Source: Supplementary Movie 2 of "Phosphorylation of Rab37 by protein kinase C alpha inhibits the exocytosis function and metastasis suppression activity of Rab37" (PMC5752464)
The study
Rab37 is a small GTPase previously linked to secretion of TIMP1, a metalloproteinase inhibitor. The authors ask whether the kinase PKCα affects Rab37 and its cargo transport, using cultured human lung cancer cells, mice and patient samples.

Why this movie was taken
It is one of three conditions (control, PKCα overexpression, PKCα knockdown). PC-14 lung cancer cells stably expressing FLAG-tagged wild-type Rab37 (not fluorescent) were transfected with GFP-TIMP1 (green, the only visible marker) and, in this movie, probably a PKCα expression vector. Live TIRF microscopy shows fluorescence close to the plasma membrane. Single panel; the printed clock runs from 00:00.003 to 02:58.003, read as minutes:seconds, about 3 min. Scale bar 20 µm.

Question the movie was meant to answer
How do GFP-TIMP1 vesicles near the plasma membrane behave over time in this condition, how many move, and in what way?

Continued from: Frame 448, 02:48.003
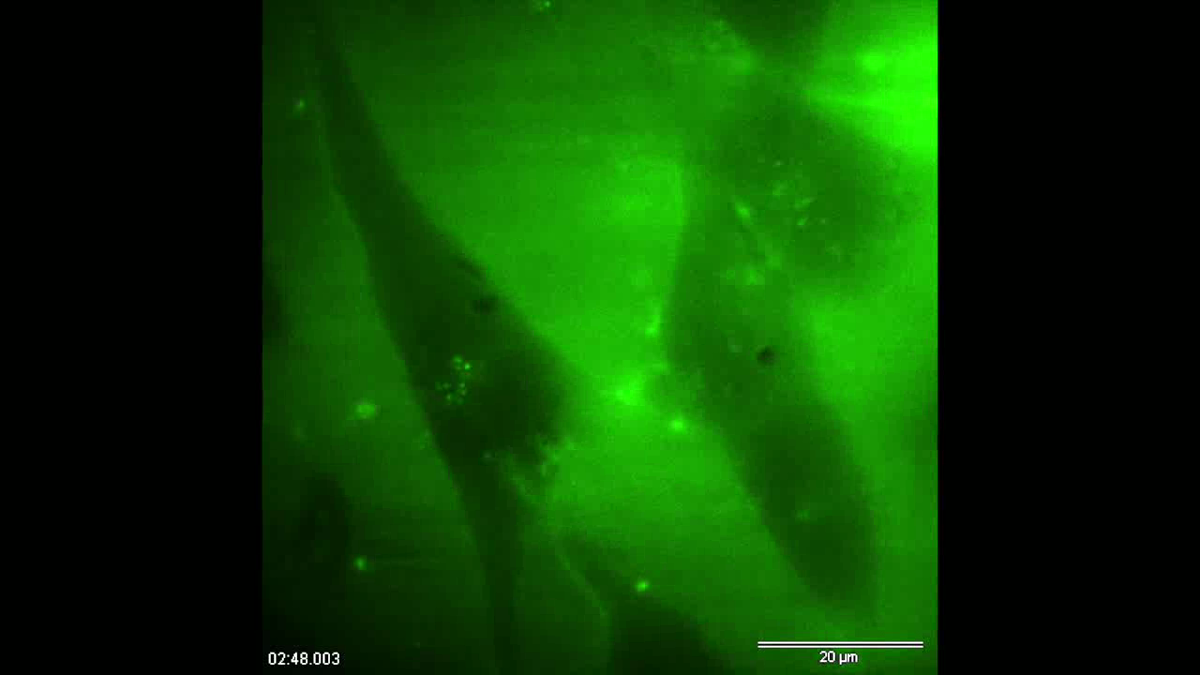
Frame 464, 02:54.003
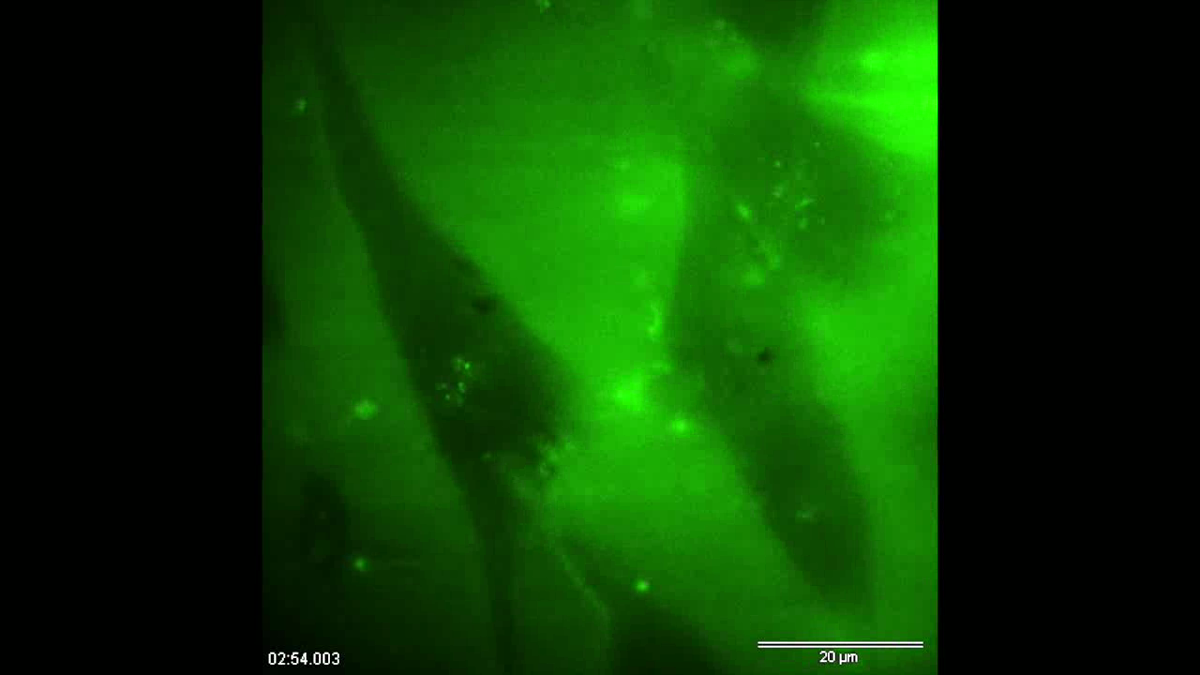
The string-bearing cell brings more of its GFP-TIMP1 carriers into view without visibly exporting any. Its inner and upper puncta, which had softened, sharpen from about 02:50–02:52 in nearly their old positions, so they had probably moved out of focus and kept their cargo. The ring does not clearly return. Small puncta also appear about 5 µm above the cluster and faintly nearer the outer margin, with no traceable path from it. Cell margins and the spindle-shaped cell's groove soften as these puncta sharpen, so a focus shift explains much of this.

The thin line's lower half now looks beaded, which weakens my preference for a fold or fibre and makes a tubule, or carriers lined up on a track, more plausible again.

The spindle-shaped cell keeps its core and faint lone punctum, with a ring-like outline clearer in the group below. The elongated cell's far-end patch stays put. I see no long run or spreading release cloud.

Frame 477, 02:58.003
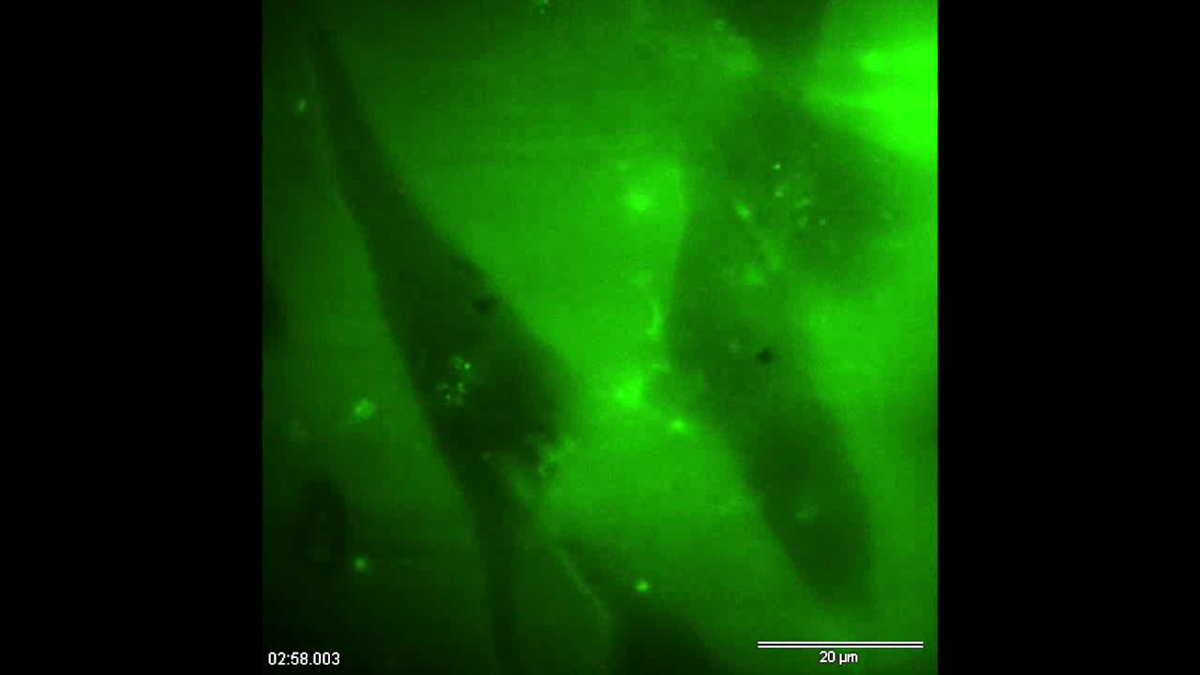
The carriers end the movie still holding GFP-TIMP1 in the same clusters, with no visible export in these last four seconds. In the string-bearing cell, the uppermost punctum brightens in place by 02:58, while the oblique streak beside it breaks into dimmer spots and the small puncta farther out fade. Such opposite changes within a few micrometres suggest that carriers at different depths shift slightly, with a focus change contributing. The thin line stays in place with little change, so its identity remains open.

The spindle-shaped cell keeps its core and the ring-like group below. The elongated cell's far-end patch opens faintly in place, probably by defocus.

Over three minutes, both main clusters kept their places but dimmed, the spindle-shaped cell's punctate signal to about a third. Most carriers moved a micron or less, flickering rather than running. The exception travelled about 4 µm toward the spindle-shaped cell's cluster at 01:08–01:34. Most are probably tethered or confined, but two-second sampling could miss brief fusions or short runs. Whether PKCα causes this confinement can't be read from this movie alone.

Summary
Lung cancer cells load GFP-TIMP1, a metalloproteinase inhibitor, into secretory carriers. In earlier work, Rab37 was linked to its secretion (PMC9717497); here Rab37 is unlabelled, so only cargo is seen. At 00:00, a spindle-shaped cell held its carriers in a cluster about 8 µm across, a neighbour held them in a curved string, and an elongated cell showed very few. Over three minutes the carriers mostly shifted by a micron or less and brightened or faded in place, several returning to the same spot after tens of seconds. The clear exception is one carrier in the spindle-shaped cell that travelled about 4 µm toward the cluster at 01:08–01:34, at about 0.15 µm/s. The string gave way to a column by about 00:34, a partial loop around 01:18–01:34, and scattered puncta by 02:58. The spindle-shaped cell's cluster kept its place but shrank to about 5–6 µm and lost roughly two-thirds of its punctate signal while the haze rose by about a fifth. Clusters dim in the paper's other two movies too, so bleaching probably contributes, alongside retreat in depth or release. Most carriers were probably tethered or confined, perhaps near an organelle.

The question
The movie answers this partly. Most GFP-TIMP1 carriers near the membrane stayed in their clusters (compare 00:00, 01:00 and 02:30), and the one convincing run inside a cell went toward a cluster, not outward. No spreading cloud marked fusion. With the same automatic tracking inside cell bodies, 2 of 65 tracks ended more than 2 µm from their start here, and one of those two probably joins neighbouring puncta. The figure was 27 of 142 in the control movie and 14 of 132 in the knockdown. That agrees with less movement when PKCα is overexpressed, but it is one field per condition with different cells, brightness and focus, and knockdown did not exceed control. Crowding, linking errors and two-second sampling make these counts rough, and fast runs or brief fusions could be missed. The haze also suggests illumination reaching beyond the membrane. The condition itself is inferred from file order.

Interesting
1. One cell's puncta looked like a ring about 3 µm across (02:26–02:44), and another's like a ring-like group (02:54–02:58). They may surround a Golgi element, endosome, lysosome or autophagosome; TIMP1 colocalises with the autophagosome marker LC3 in other lung cancer cells (PMC9717497). Confidence is low, since defocus makes rings and compression squared off the first one. LC3 and organelle markers with confocal z-stacks would test this.

2. The elongated cell is bordered by bright patches that largely kept their places for three minutes, and a spot beyond the spindle-shaped cell's tail brightened about threefold by 01:10, against about 1.4-fold for the haze. They could be GFP-TIMP1 bound to matrix or left on the substrate, or debris. The persistence is clear, the identity is a guess. Staining unpermeabilised cells for GFP, with untransfected controls, would help.

3. The one directed carrier moved toward a cluster, not the cell margin. It might be returning cargo to a recycling or degradative compartment, or a carrier moving along the underside of the cell. One example gives low confidence. Faster imaging with a microtubule marker, nocodazole, and an endosome marker would distinguish these.

